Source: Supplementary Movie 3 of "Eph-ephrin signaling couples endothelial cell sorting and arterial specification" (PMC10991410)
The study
The authors use mouse retinas and cultured human endothelial cells to test what the receptor EphB4 and its ligand ephrin-B2 do in artery formation, including how cells migrate under fluid flow.

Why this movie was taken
It is one of three matching movies (control siRNA, EPHB4 siRNA, and EPHB4 plus DACH1 siRNA); this one is the double knockdown. Dach1 is a transcription factor previously linked to shear stress-guided migration. Human umbilical venous endothelial cells (HUVECs) in a gelatin-coated flow channel, 24 h after siRNA knockdown, were exposed to 15 dyn/cm² shear stress (arterial flow). Single panel, transmitted-light view; the arrow shows flow running from bottom to top. Dots and lines are manual tracks of selected cells: purple (magenta) for cells classed as migrating with the flow, yellow for cells classed as migrating against it. Colours are already assigned in the first frame. One frame every 10 min for 24 h; clock in hours:minutes. No scale bar.

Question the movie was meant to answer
When both EPHB4 and DACH1 are knocked down, in which direction do cells migrate relative to the flow, and do they change direction over 24 h?

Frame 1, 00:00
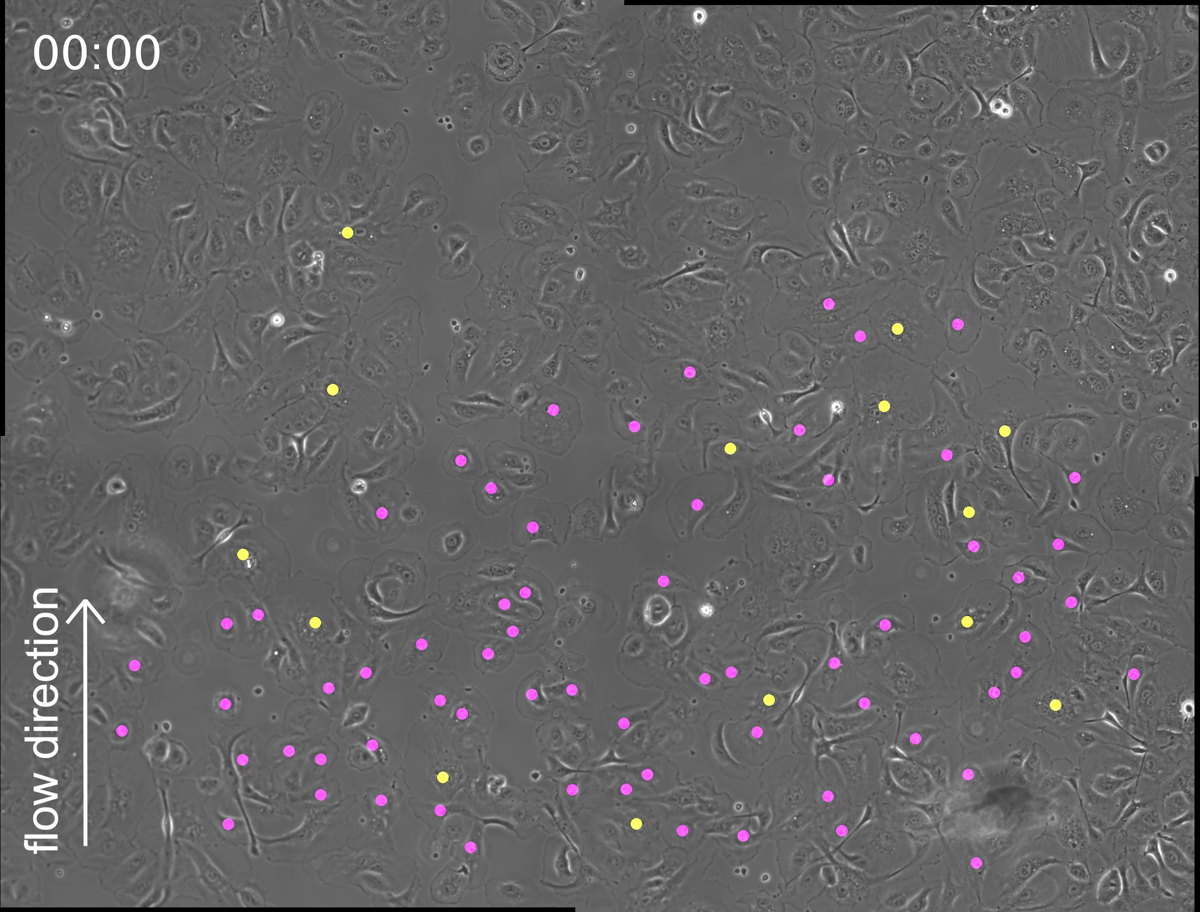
These are human umbilical vein endothelial cells, the lining cells of a vessel, on gelatin and newly exposed to artery-level shear stress. Endothelial cells sense shear through junctional and surface mechanosensors, then polarise their cytoskeleton and crawl by extending lamellipodia and gripping the substrate. In developing vessels, many migrate against flow, from veins toward arteries, which helps build arteries. EphB4 is a venous-enriched receptor that signals on contact with ephrin-B2, while DACH1 has been linked to shear-guided migration. With both targeted by siRNA, the movie asks which direction cells choose without normal levels of either; knockdown itself cannot be seen here.

At time zero the cells show no common axis. Broad, flat cells with thin lamellae lie among spindle-shaped ones pointing in various directions, as expected before a response to flow. The layer is incomplete: cells touch in patches, but cell-free gaps leave room to crawl, so contact signalling is probably uneven. A few rounded, refractile cells may be dividing or detaching.

Among tracked cells, those classed as moving with flow greatly outnumber those classed as moving against it, roughly 65 to 14. These labels were assigned from the tracking, so this frame shows no migration yet, and both classes are intermingled with no obvious difference in shape.

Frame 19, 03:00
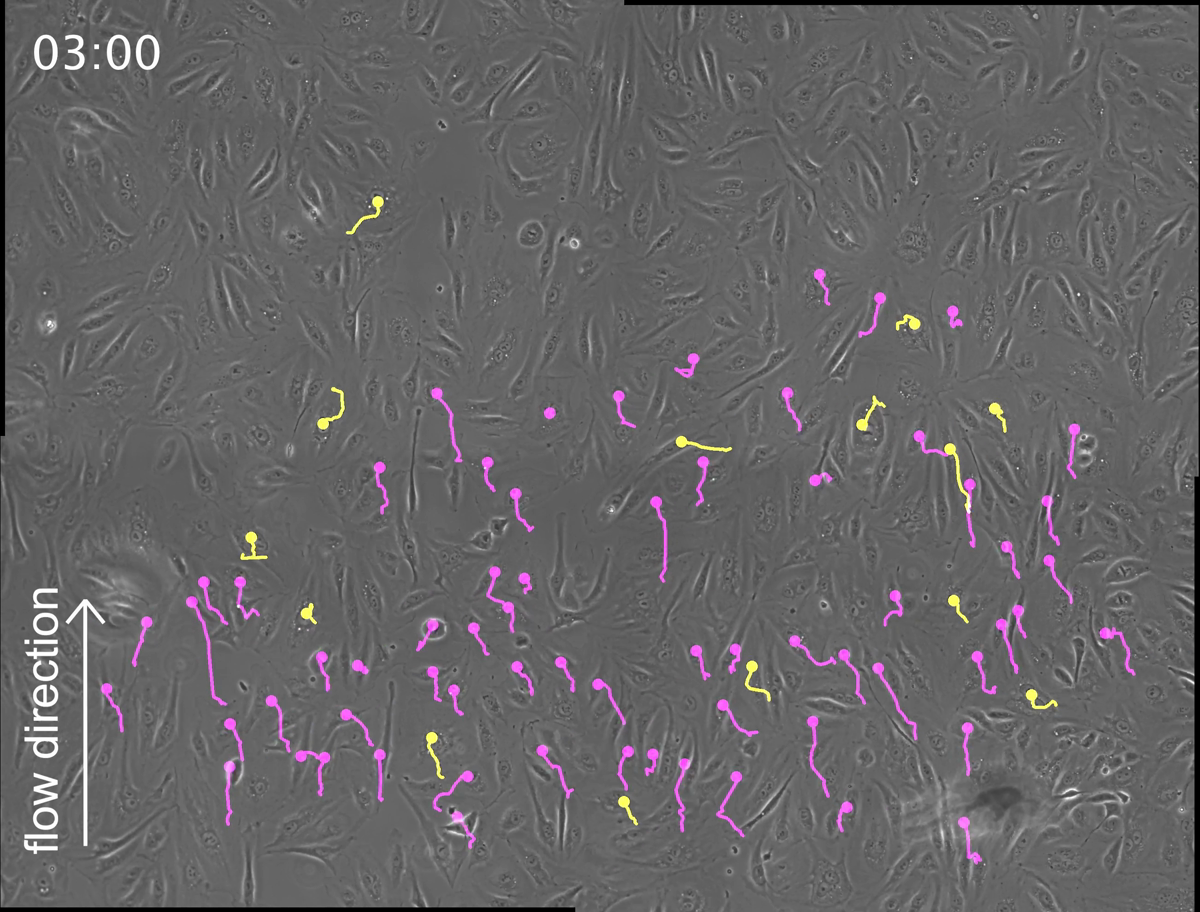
The endothelial cells have begun crawling, and at this stage nearly all of them travel downstream. After little displacement in the first half hour, most magenta tracks lengthen with the flow, often with a slight slant. Most cells classed as against-flow also end up downstream of their starting points, and only two are clearly upstream, so that class cannot describe this early phase and probably reflects later reversal.

Uneven speeds, bends and pauses among neighbours suggest active migration rather than a layer being pushed, though shear may bias where adhesions hold or release. With siRNA against EPHB4 and DACH1, cells can still move and take on a directional bias; this movie alone cannot say which knockdown matters.

Cells have also changed shape: many broad ones are now spindle-shaped, and local groups lie roughly along the flow, probably through actin and adhesion remodelling. Alignment remains patchy. A few tracked cells round up briefly, possibly to divide.

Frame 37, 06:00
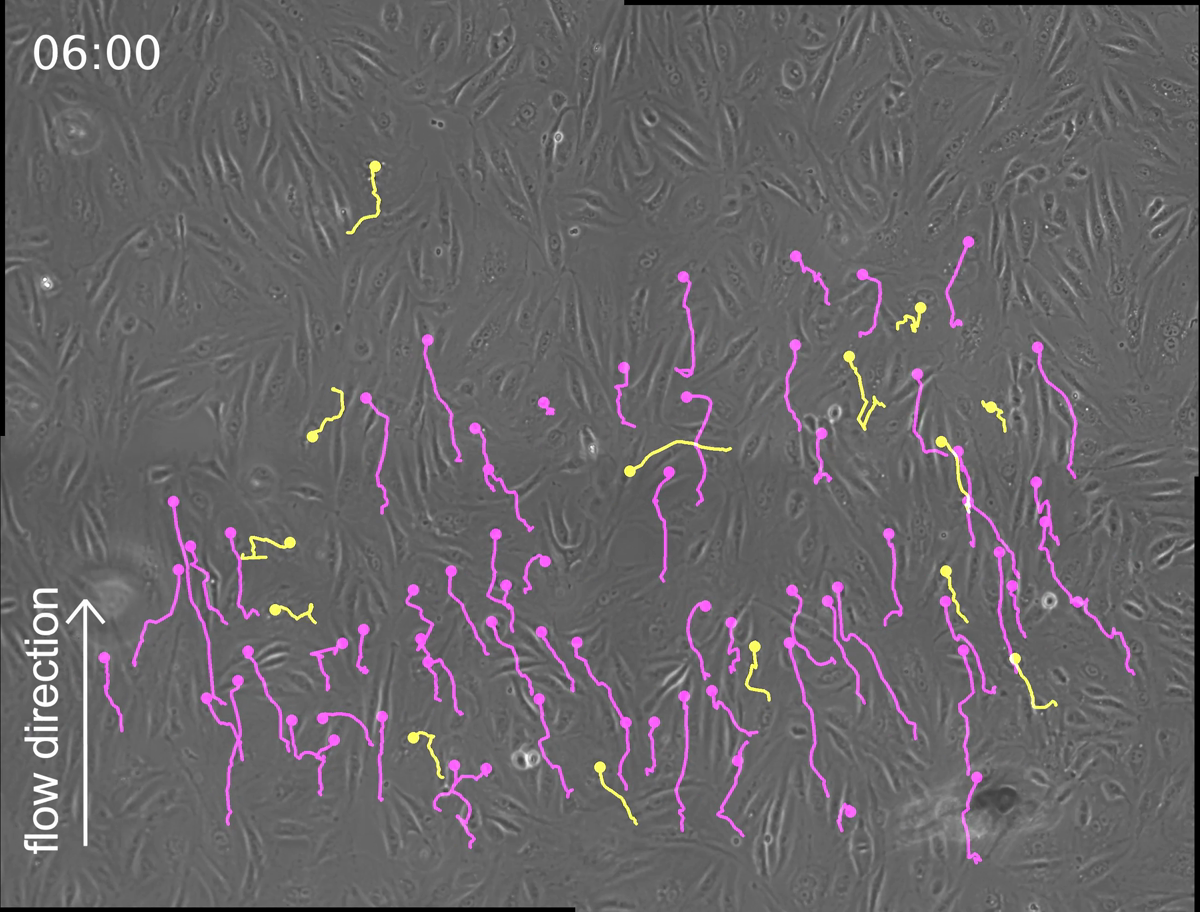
Downstream migration persists at a steady pace: nearly all magenta cells extend their tracks with the flow, about as far as in the first three hours and along paths no straighter than before, while a few barely move. The cells are probably holding lamellipodia at the downstream end and renewing adhesions there, so the directional bias set up early is being maintained rather than strengthened.

The yellow cells show that this bias is not uniform. One crawls slowly upstream, and another that had moved sideways now curves slightly upstream. Several stall or go sideways, and others continue downstream, mostly more slowly than their magenta neighbours. One that had been upstream turned back with the flow soon after 03:00 and passed its starting point. Such varied behaviour under the same imposed flow argues against passive drag, though local cell contacts could also slow or deflect cells. A general reversal has not begun, and slowing in some yellow cells could be a prelude.

More cells are now slender and lie near the flow axis, especially in local groups. Since the cells aligned while moving downstream, alignment alone does not set which end leads.

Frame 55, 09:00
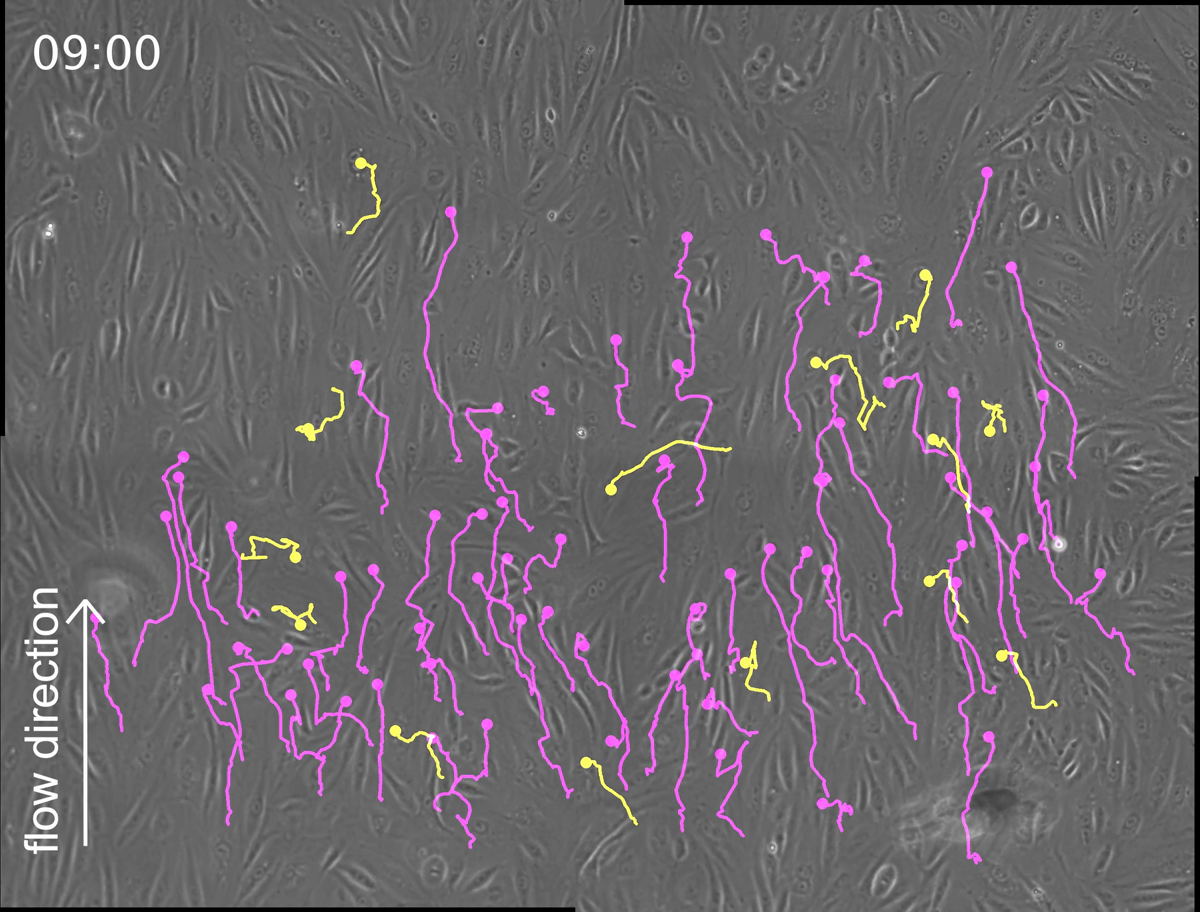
The tracked endothelial cells are diverging: most keep crawling with the flow, while the yellow minority has largely lost downstream movement and partly begun to turn back. Many magenta tracks lengthen substantially, and one long-travelling cell covers about as much ground in these 3 h as in the first six, so its downstream polarity has not decayed. Other magenta cells stall, loop or slip slightly upstream, so pausing alone does not predict reversal.

Among yellow cells, about six edge upstream, some also drifting sideways; most others stall or move sideways, and one still advances downstream. This strengthens the idea that slowing precedes reversal in these cells. Probably the downstream lamellipodium weakens before a new leading edge forms, although crowding or contact with neighbours could also stop them. These upstream steps remain short.

A few cells round up transiently, probably to divide, which could briefly interrupt polarity. The population has not reversed under the double knockdown.

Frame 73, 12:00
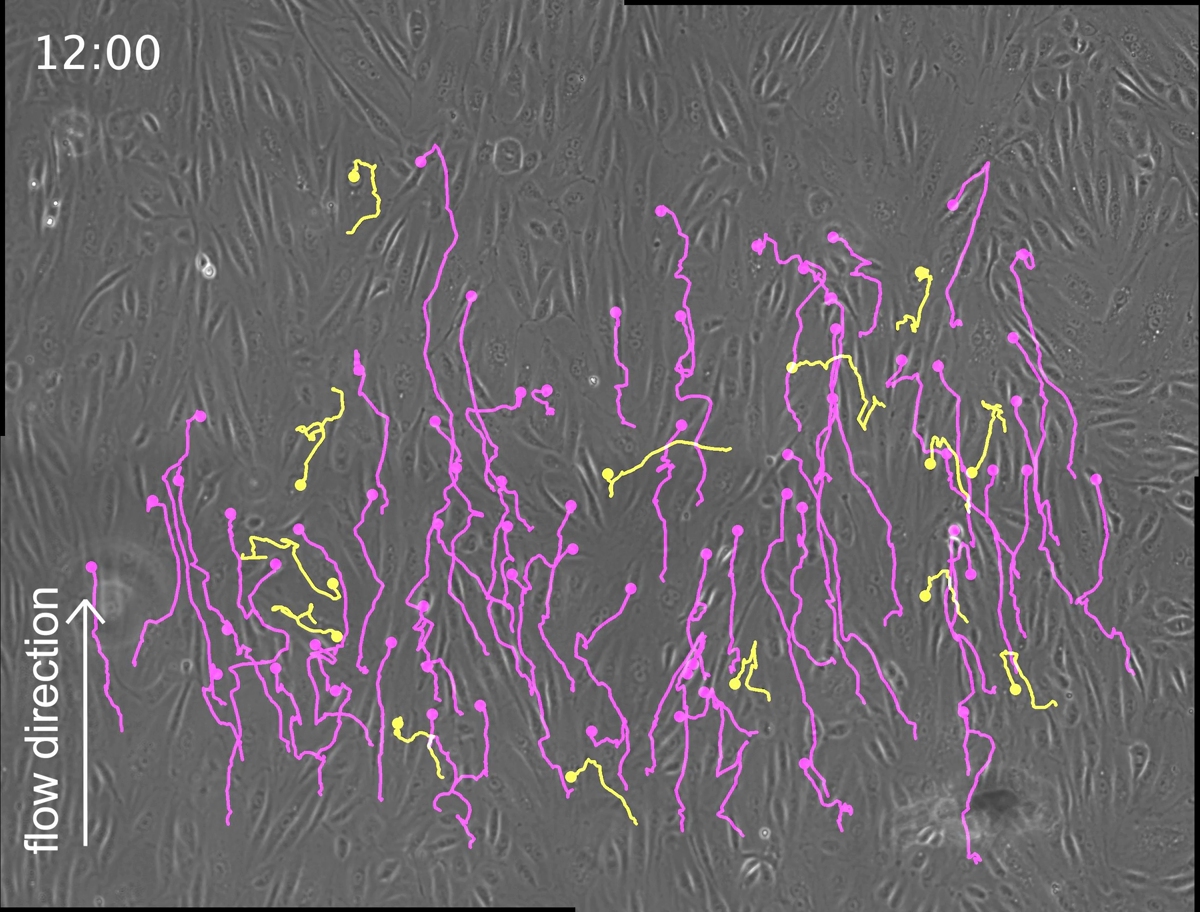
The yellow minority is now changing sides: about nine of the 14 cells crawl upstream, up from roughly six, and a few make clear headway rather than edging back. Those that stalled or drifted sideways supply much of this reversal, supporting slowing as its prelude. The rest mostly stall or move sideways, and one dips upstream and then returns, so a new front is not always stable. Because upstream steps occur against continuous shear, they must be active crawling, probably from new protrusions and adhesions at the upstream end.

Most magenta cells still advance with the flow, some over long straight stretches. Two of the farthest-downstream cells, however, turn back, one from about 10:00 to 10:30 and the other at about 11:30. Long downstream travel therefore does not lock polarity, and reversal is not confined to the yellow class. Neighbours turn at different times, suggesting a cell-by-cell decision, perhaps tuned by contacts or residual protein. Under the double knockdown, downstream movement still dominates the tracked cells.

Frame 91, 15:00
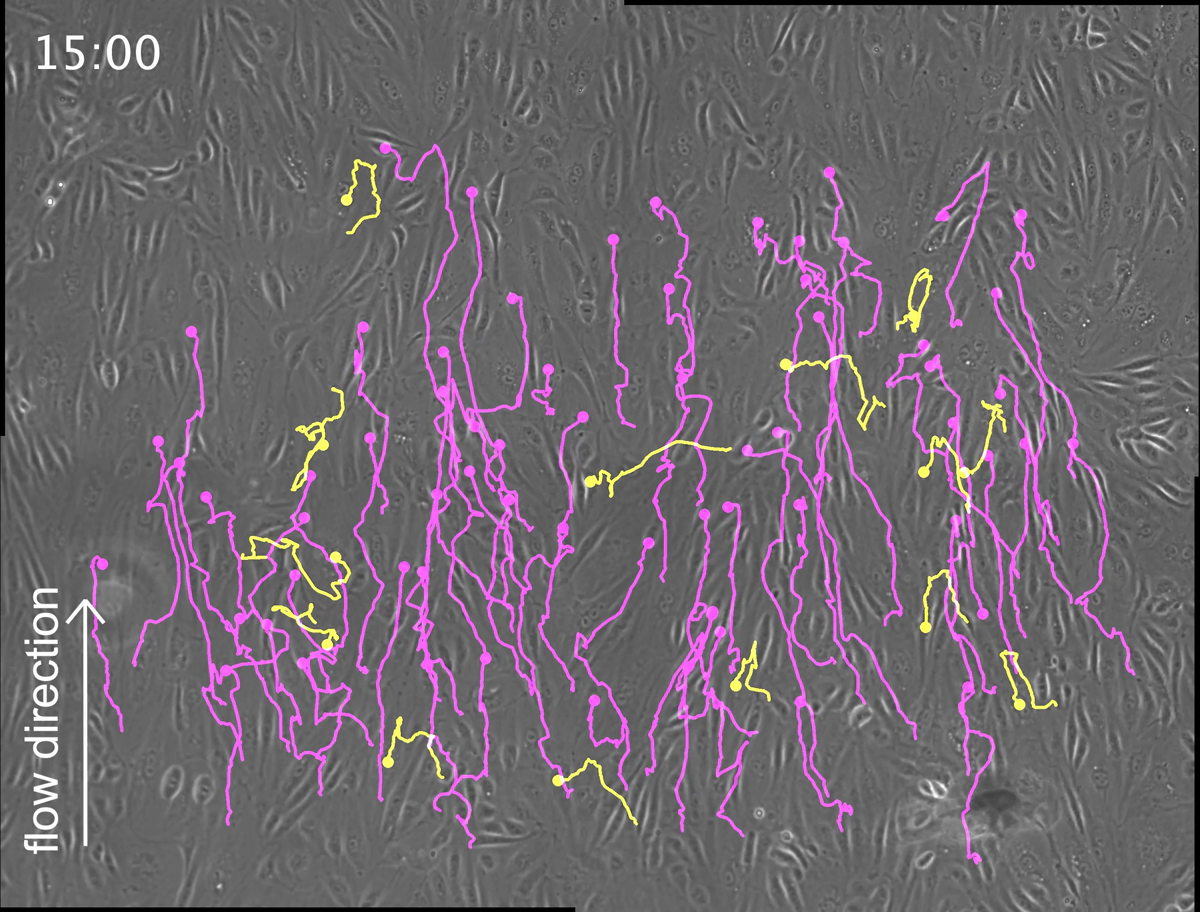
The minority's reversal has not spread: about five yellow cells make clear upstream progress, a few more edge that way, and most of the rest stall or drift sideways. Two that had been moving upstream turn back with the flow. An upstream front is therefore still reversible late in the experiment, probably because new protrusions at that end are not consistently stabilised.

Most magenta cells keep advancing downstream. One that had moved sideways earlier now takes a long, fairly straight downstream path, so a change of direction can also restore the dominant bias. Of the two far-downstream cells that had turned back, one crawls upstream until about 13:30 and then swings back with the flow, while the other barely progresses. Their turns were not the start of a wider reversal.

Under the double knockdown, the population still favours downstream migration after 15 h of shear. Neighbours differ, perhaps through local contacts or residual protein, but without the matching movies neither gene's contribution can be separated.

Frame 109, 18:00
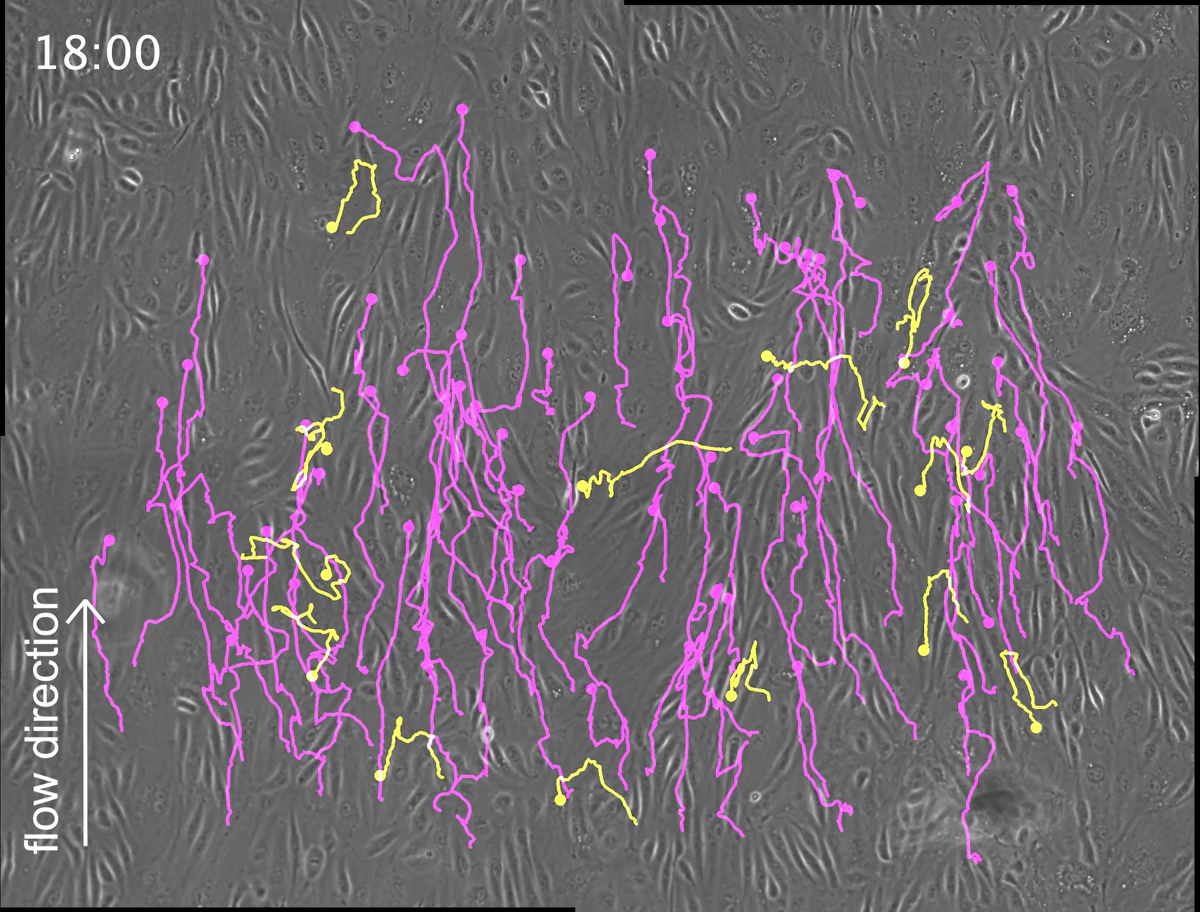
The downstream drive is beginning to weaken. Most magenta cells, about 45 of 66, still continue with the flow, and the fastest cover long, fairly straight distances, but the typical magenta cell gains only about two thirds of what it gained in the previous three hours. The fall becomes clear after about 15:00, so these cells are not simply renewing their downstream front unchanged; adaptation to shear, crowding or other late influences could be responsible. About half a dozen magenta cells turn back, at least two of them well downstream, and one of these veers sideways first. They do so beside cells still advancing, so the change is uneven rather than a coordinated turn.

The yellow minority is regaining upstream momentum: about eight of the 14 cells clearly crawl against the flow, and a couple more edge that way. One that had looped around 11:00 to 13:00 has held its upstream course since and now makes the longest step, so a cell can settle on an upstream front after hours of indecision, although most steps stay short. One yellow cell moves with the flow; the others stall or drift sideways.

One tracked magenta cell divides: it rounds up from about 17:20 and by 18:00 has separated into two flattening daughters. After 18 h, the double-knockdown population still favours downstream migration, but less strongly.

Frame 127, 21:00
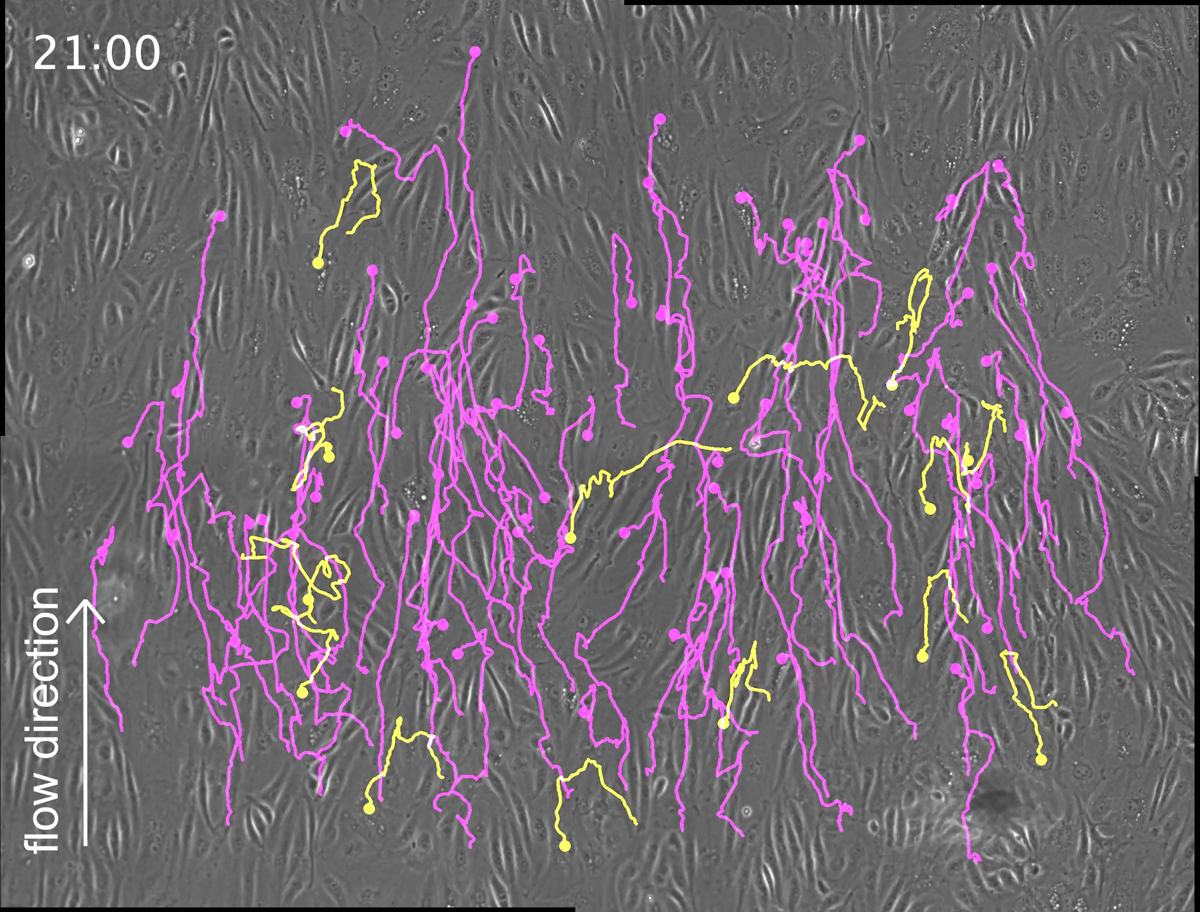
The population's downstream migration has nearly stalled. The yellow minority is now its most consistent: about 11 cells crawl upstream, several by their clearest steps yet, the rest barely move and none makes clear headway with the flow. The cell that had jittered sideways for hours makes one of the longest of these steps, mostly after 19:30, so its upstream front has probably stabilised.

The magenta class has split. The leading cell and about 25 others still advance downstream, some over long, straight paths, but about as many have stalled, and roughly 16 back up, some substantially, including cells that had gone downstream for many hours. The typical magenta cell makes almost no net progress, and counting both classes upstream and downstream movers are about equal. Neighbours still differ, so this is an uneven loss of downstream polarity; adaptation to shear, crowding or recovering protein could each contribute. Meanwhile the cells lie more closely along the flow than before, so they are losing a preferred end, not their axis.

Final positions nevertheless remain mostly downstream of the starts, so late turning has not cancelled the earlier migration under the double knockdown.

